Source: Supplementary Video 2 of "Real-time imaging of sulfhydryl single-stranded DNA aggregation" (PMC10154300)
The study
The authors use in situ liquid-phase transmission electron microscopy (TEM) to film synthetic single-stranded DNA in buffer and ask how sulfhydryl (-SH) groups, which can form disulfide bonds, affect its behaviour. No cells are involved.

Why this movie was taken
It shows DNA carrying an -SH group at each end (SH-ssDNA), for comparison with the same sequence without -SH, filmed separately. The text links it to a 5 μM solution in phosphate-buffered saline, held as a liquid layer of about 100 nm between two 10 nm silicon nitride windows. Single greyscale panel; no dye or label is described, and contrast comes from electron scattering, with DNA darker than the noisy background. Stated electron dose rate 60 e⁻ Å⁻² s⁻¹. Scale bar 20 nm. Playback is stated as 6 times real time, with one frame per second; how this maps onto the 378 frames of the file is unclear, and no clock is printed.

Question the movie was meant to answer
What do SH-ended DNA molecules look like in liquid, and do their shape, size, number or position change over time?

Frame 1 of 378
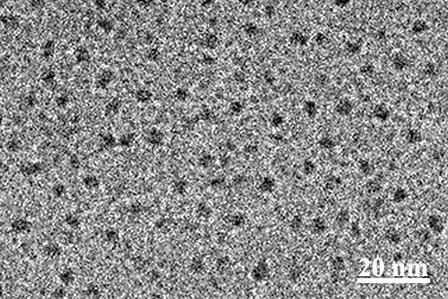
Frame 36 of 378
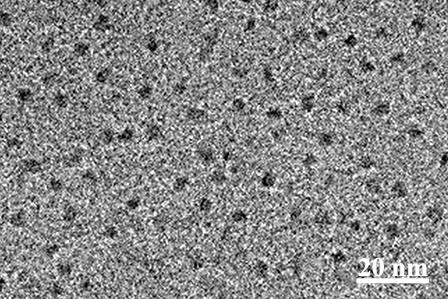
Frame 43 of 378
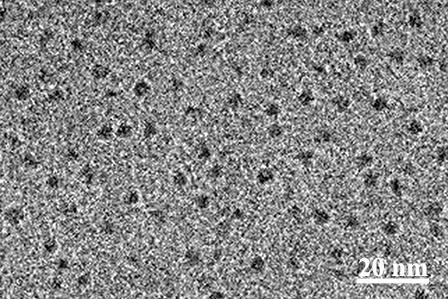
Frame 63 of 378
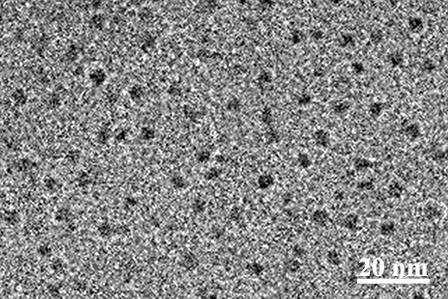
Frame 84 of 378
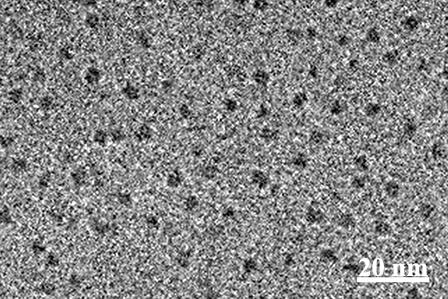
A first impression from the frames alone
Several DNA pairs dwell at about 5 nm before joining or for most of the movie, as if held at a preferred spacing. Seen: the close pair stays near 5 nm centre to centre for over 200 frames. The pair right of centre also stays near 5 nm. The lower-left pair sits at about 5.3 nm through frames 73-144 before closing, and two other pairs sit at 5.0-5.2 nm before they join. Measured from the movie: each molecule wanders about 2.3 nm independently by the end, so a random walk would have spread a pair's spacing by roughly 1.5-2 nm by frame 200. The spacing seems steadier than that. Inference: some pairs may be tethered dimers, two coils joined by a short stretched strand or disulfide too weakly scattering to see. Alternatively 5 nm is simply the contact distance of two coils, or the smallest separation that can be resolved. The pairs were noticed because they were close, so selection is a serious concern.

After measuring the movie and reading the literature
One DNA pair moves together; 5 nm not preferred
Filmed DNA particles lie about 5 nm apart less often than chance predicts, and of four close pairs that could be followed only one kept a steady spacing and moved together, which hints at, but does not prove, a joined pair.

What is missing comes first: no chemical control exists in these files, so nothing here can show a disulfide tether, and the surviving case is one pair in one movie.

The claim was that several thiol-ended DNA pairs sit near 5 nm, as if held at a preferred spacing. I tracked the particles after removing shared drift and asked whether 5 nm is over-represented, whether its spread is too small, and whether partners move together.

As a population property the claim fails. Spacings of 5-6 nm occur at about half the random rate, while about 10 nm is mildly favoured. Detection is not responsible: inserted pairs were both found in 89% of cases at 4 nm and 99% at 5 nm. Close pairs also change spacing as much as distant pairs over 20 and 60 frames. At 200 frames only two close pairs remain, and they do look steadier; one of them is the exception below.

Of four close pairs that could be followed, three are not held. The pair right of centre ranges over 4.4-7.1 nm with independent motion, and two others open to about 8 nm. The reader's upper pairs were not tested one by one.

The fourth, left of centre, stays at 5.1 nm with an SD of 0.25 nm, near the measuring error of a rigid inserted pair, although one filter setting gave 0.37. None of 992 distant pairs and none of 27 neighbours at 6.3-11 nm was as steady. Its members share motion over 80 frames more than any of the 992 distant pairs, yet 1 of the 27 neighbours matched it, and at 20-40 frames its sharing is unremarkable. Independent tracks re-placed at this distance were as steady in 0.08% of placements that never collided. I infer physical coupling at about 65%. Luck with selection, or a shared drifting patch of window, remain open; neighbours in general share some motion at long lags. Later one blob is seen there, but merging was not tested.

The paper covers much of this: dumbbell dimers, and pairs lingering at roughly 2.5-5 nm before closing. Its stated mean distance of 5.4 nm is below my centre-to-centre nearest-neighbour value of 8.7 nm; the definitions may differ. Video 4 is no replicate, since its drift follows this movie, and the non-thiol control shows no 5 nm peak.

What remains new is small: one measured steady pair, and a deficit of close neighbours whose cause, repulsion or loss by merging, is untested. Useful next tests are a reducing agent, one-thiol DNA, and blind selection of close pairs.

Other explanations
(1) Resolution floor makes 5 nm: excluded; 4 nm pairs resolved in 89%, bias at 5.0 nm +0.08 nm. (2) Steady pair is luck plus selection: about 15%. Per-pair chance about 0.1%, about 0.3% over four pairs, more for the reader's wider search; in a simple simulation it rises to 17-20% if both particles had only 0.3 times mean mobility, but their measured MSD (1.21 and 0.87 nm2 at 80 frames, population median 1.74) is about 0.5-0.7 times the median, where 0.5 times mobility gives about 5%. (3) Both carried by one locally drifting patch of window or viscous layer: about 20%; general neighbour correlation at long lags favours this, while 0 of 27 neighbours as steady disfavours it. (4) Disulfide tether versus contact or van der Waals: cannot be separated. (5) Cause of the deficit at 4-8 nm (repulsion, loss by merging): untested.

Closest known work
Nearest opened: PMC10154300 (source, full text): dimers and pre-merger distance traces in the same system. Left as new: one measured case of steady spacing with shared motion, and a deficit of spacings at 4-8 nm. PMC11656691 (opened, opening passages only): gold pairs repel or attract under the beam; different material. PMC8023318 (opened by keyword): artefactual diffusion near the liquid-cell window; no pair analysis in the passages read. PMC5788991 and PMC7042275 (abstracts only): gold pairs guided once ligand layers overlap; ZnO forces acting beyond 5 nm.

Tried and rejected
Small LoG filters (sigma 3) split particles and gave false 1-3 nm neighbours; sigma 4.2 adopted. It still leaves some 1.5-2.5 nm counts late (g up to 0.58 at 1.5 nm, lower threshold), probably splitting. Registering Video 4 onto Video 2 failed (best match 0.26) although drifts agree; slopes 1.07 in y, 1.66 in x against 1.08 expected, unexplained. Image-based drift missed up to 7 px late and was corrected from tracks. Random-walk simulation gave P(SD<=0.30) 0.002-0.005 at mean mobility, about 0.05 at half and 0.17-0.20 at 0.3 times; measured tracks were then used as the null. Merging of the steady pair was dropped as a claim: one blob is seen there from about frame 296, but fading or defocus of one member was not excluded.

